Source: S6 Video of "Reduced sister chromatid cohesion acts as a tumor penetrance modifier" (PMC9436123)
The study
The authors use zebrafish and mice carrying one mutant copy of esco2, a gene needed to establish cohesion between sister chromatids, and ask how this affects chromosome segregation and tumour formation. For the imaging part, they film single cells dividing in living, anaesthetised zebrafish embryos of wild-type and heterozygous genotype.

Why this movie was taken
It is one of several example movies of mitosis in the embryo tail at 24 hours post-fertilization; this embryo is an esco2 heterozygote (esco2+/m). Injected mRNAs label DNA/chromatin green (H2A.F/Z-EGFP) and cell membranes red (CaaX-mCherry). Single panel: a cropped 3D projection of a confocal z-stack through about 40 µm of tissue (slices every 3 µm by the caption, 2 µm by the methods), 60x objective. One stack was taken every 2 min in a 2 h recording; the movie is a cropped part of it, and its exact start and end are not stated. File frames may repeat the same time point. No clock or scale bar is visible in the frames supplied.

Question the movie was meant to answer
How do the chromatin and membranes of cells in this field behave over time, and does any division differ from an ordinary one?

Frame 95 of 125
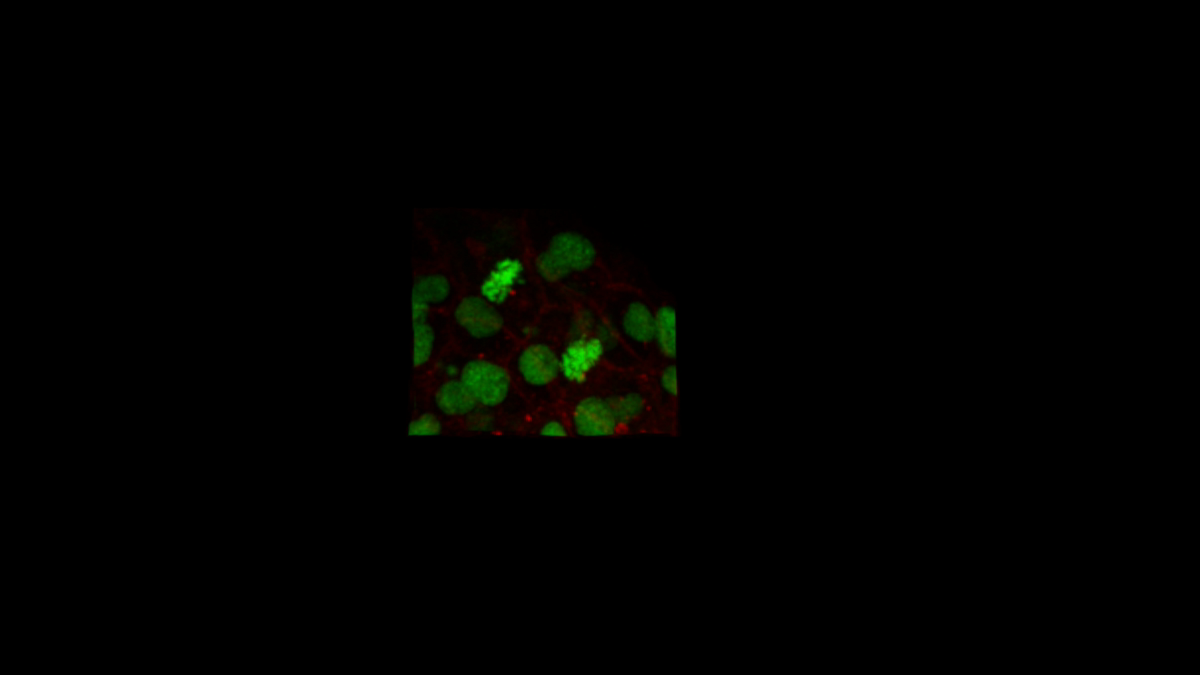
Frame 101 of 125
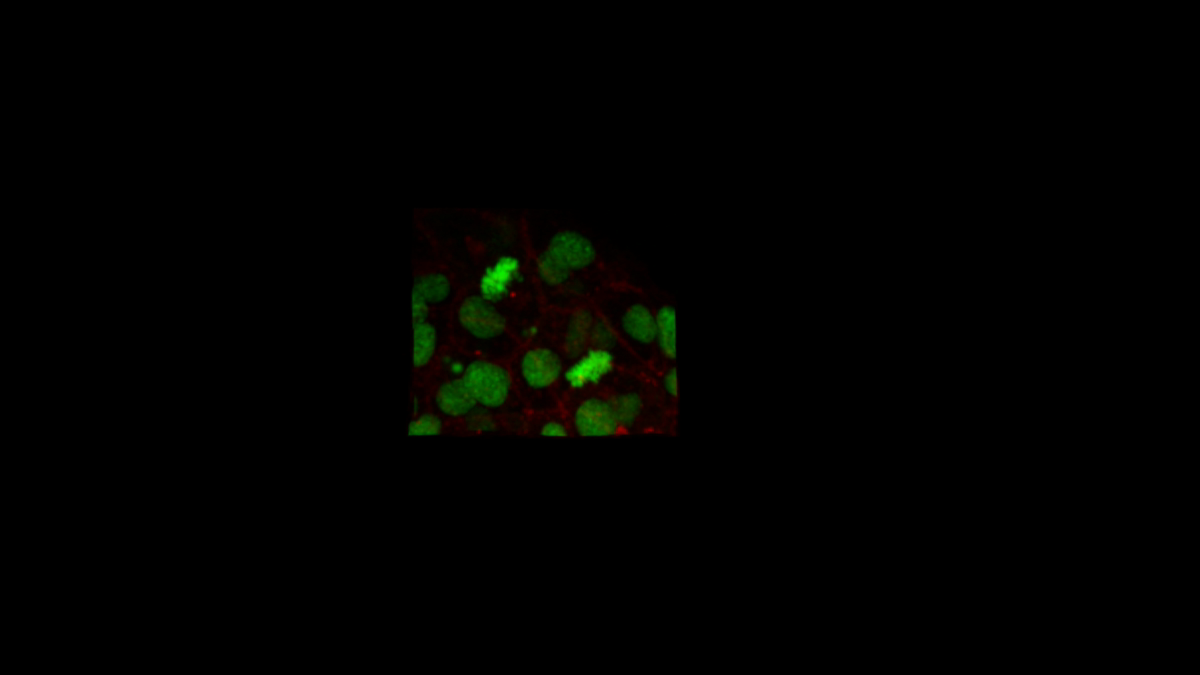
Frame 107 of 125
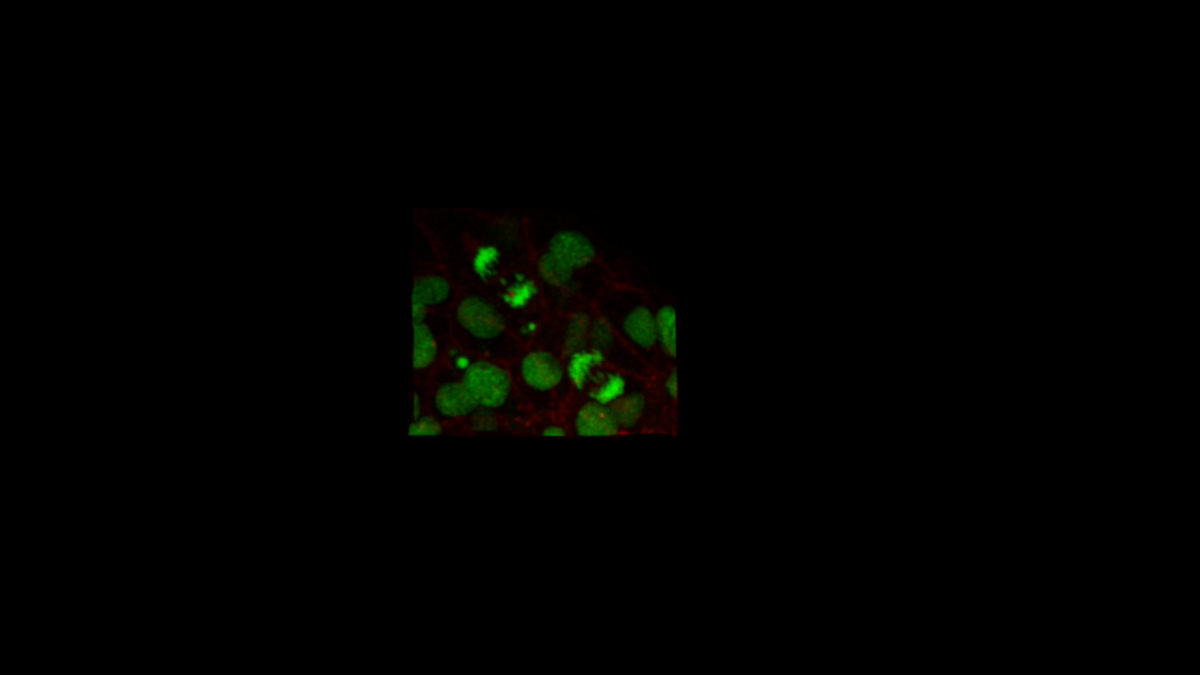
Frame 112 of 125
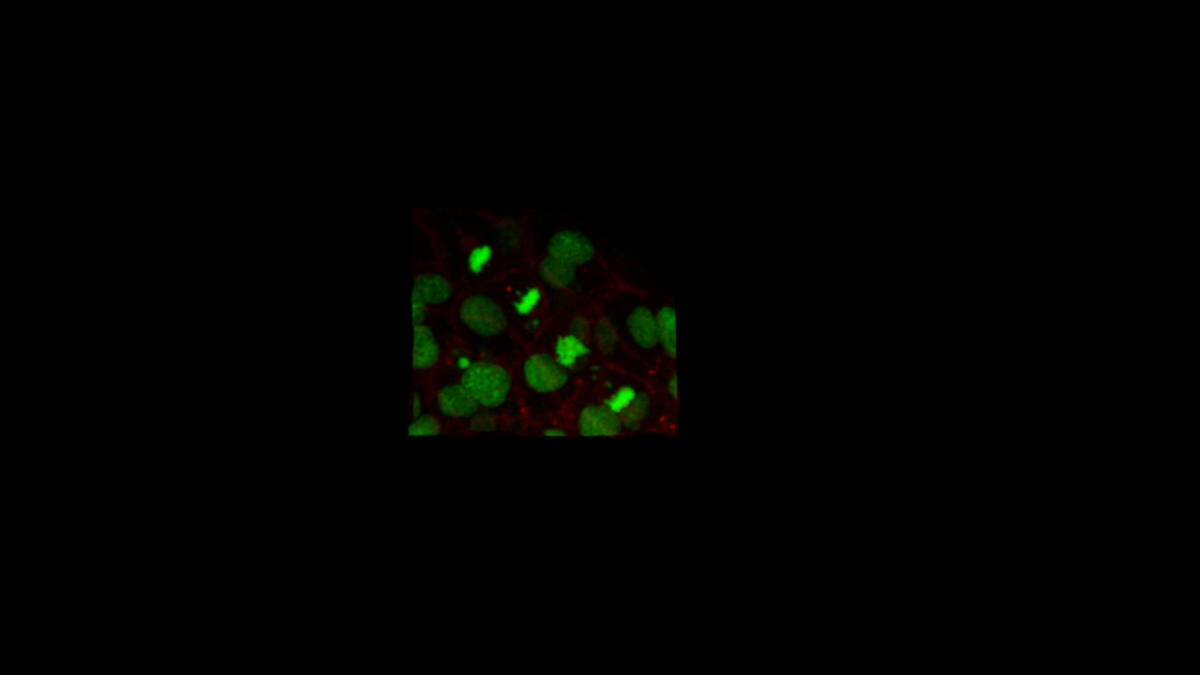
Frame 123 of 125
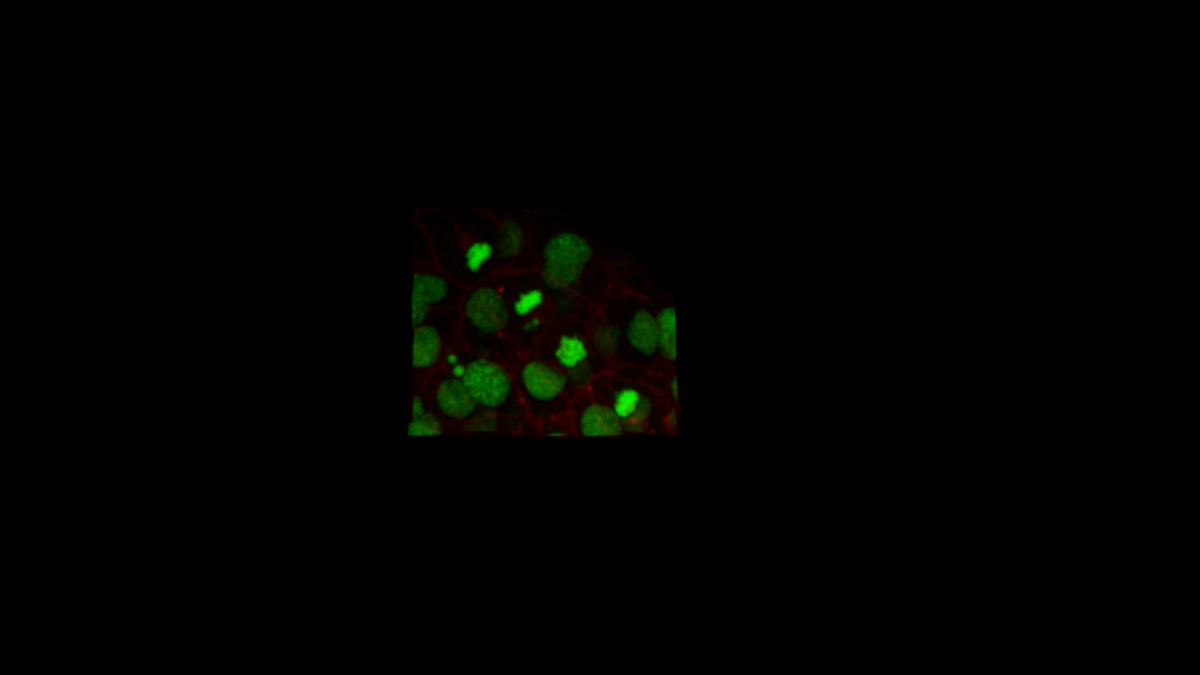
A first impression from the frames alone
Two neighbouring spindles converge on one shared axis, leaving four daughter sets in an evenly spaced line. Frames: the two metaphase plates start at clearly different angles (83) and turn toward each other's orientation (95-101). After anaphase (112-123) the four H2A.F/Z-EGFP sets lie almost on one straight line with similar gaps, including the gap between the two cells. The notes mention nearly parallel axes but not collinearity, convergence or even spacing. Knowledge: cortical dynein and tissue tension or polarity can rotate spindles late in metaphase. Inference: the cells may share a mechanical or polarity cue, or be sisters of an earlier division repeating its axis and adding cells to a row. One pair could align by chance, and only the projected angle is visible.

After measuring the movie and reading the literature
Two neighbouring dividing cells line up, probably ordinarily
In one pair of neighbouring cells dividing together in a zebrafish tail, the four chromosome sets ended almost in a straight row, but the only other testable pair did not line up, so shared tissue direction or chance are the likeliest explanations.

The tests this idea needs, 3D spindle axes, lineage and many neighbouring pairs, cannot be run on these projected clips. The one comparison that can be made goes against it: the only other adjacent divisions, in S3, differ by about 55-83 degrees. The score is therefore one aligned pair of two.

What is seen is real. Two neighbouring cells in an esco2 heterozygote tail divide together, and at all three time points from frame 112 their four chromosome sets form a nearly straight row. The two axes lie at 42-44 degrees, within 2 degrees of each other, the cells are joined along 46-47 degrees, and the sets deviate by about 2 pixels over 200, at every threshold tried. The gaps match within 5-7%, but in early anaphase they are 53, 91 and 40 pixels. Even spacing is therefore where the sets arrive (inference).

Convergence is only half right. The spindles turn in opposite senses from before frame 95, pass each other, and at the last metaphase time point are 14 degrees apart the other way; anaphase settles them. Field drift is not the cause: neighbouring nuclei move 1-5 pixels while the plates separate by 38.

Late plate swinging is ordinary. It occurs in wild-type S1, checked by overlay, and in S2, and frog epithelial spindles rotate until anaphase.

The cause is untested. I favour a shared local tissue direction plus luck: the embryo edge beside the pair runs at 34-39 degrees. Against this, nearby interphase nuclei share no long axis, and a shared direction does not explain why the cells also lie along it. Simulated rows this straight arise in about 1% of cases with a shared direction and about 0.2% with independent axes. These figures follow the noticing, use one pair in 2D, and are not significance tests, so chance remains a strong rival.

Direct influence between the cells is less likely. Both axes approach the joining line from opposite sides, but one overshoots it. The authors think these cells fused; a membrane-like line lies between them at frame 83, with unclear profiles later. One daughter set looks rounder, so depth may matter.

The paper text and Figs 4 and 5 do not report division orientation. The nearest work, in fly embryos, shows that dividing neighbours can reorient divisions in metaphase; tension-biased, locally synchronous divisions are known in fly wing. What is left is a single example in zebrafish tail.

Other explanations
1. Chance, noticed afterwards: about 30%. For: one pair; 0 of 1 other pair aligned; axes crossed and were 14 deg apart at the last metaphase time point. Against: two independent random in-plane axes give so straight a row in 0.14-0.29% of simulations, not corrected for the many patterns that could have been noticed.

2. Direct influence between the two mitoses (contact, compression, or the authors' proposed fusion): about 10%. For: both axes start on opposite sides of the 46 deg joining line and end near it; plates move apart along it by 38 px in about 4 min. Against: overshoot of B past the line by 11 deg at 101; S3 pair not aligned; a membrane-like red peak lies between the cells at 83 (48 against 10-34 elsewhere on the line), though later profiles are unclear and a projection cannot show whether cytoplasm is shared. No spindle or force marker.

3. Sisters repeating an earlier axis: about 5%. For: near-identical timing. Against/untested: no lineage; both are already separate interphase nuclei at frame 1.

4. Projection hiding different depths or tilts: about 5% as the whole explanation. For: rounder B1 set. Against: similar projected separations in both cells (66 and 75 px at 118).

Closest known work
All opened at passages, not read whole, unless marked.

Nearest: PMC11165716, fly embryo: compression from neighbouring dividing cells reorients divisions during metaphase. Same: a neighbour's mitosis can change a late division axis. Differs: hundreds of divisions with measured cell shape; no collinear row.

PMC11419669, fly pupal wing: division axis biased along tissue tension; close neighbours' divisions correlated in time. Differs: statistical, fly.

PMC5431842, mouse skin: mitoses align with long axes of neighbouring interphase cells through planar polarity; a figure shows three divisions aligned along one body axis. Differs: mouse, interphase cue.

PMC3332010, Xenopus: spindles rotate in plane until anaphase. PMC4958339, fly wing disc: pre-anaphase spindle angles (to the tissue plane) do not predict division axis.

Abstract only: PMC7335183, oriented divisions in zebrafish gastrula; PMC6302072, actomyosin cables orient divisions.

Left as new: only this one example, in 24 hpf zebrafish tail, of two neighbours ending collinear; no mechanism.

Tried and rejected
Drift or whole-field rotation: rejected. My first draft misstated neighbour movement; the recomputed range for 90 to 101 is 1.4-5.4 px, three of six below 3 px. Threshold dependence of the row: none. Saturation: rejected. Interphase nuclear axes as a tissue cue: scattered, some segments merged, does not support my reading. Membrane profile: clear peak at 83 only. First plate-angle run with fixed thresholds found nothing in S1 and missed S2 frames, discarded; redone and S1 checked by overlay, where frames 100-138 are ragged prometaphase and not counted. S5 plate angles are from a compact arrested mass and not used. Micron scale: stamp only in S3-S5, so pixels are kept. Off-target searches: checks.

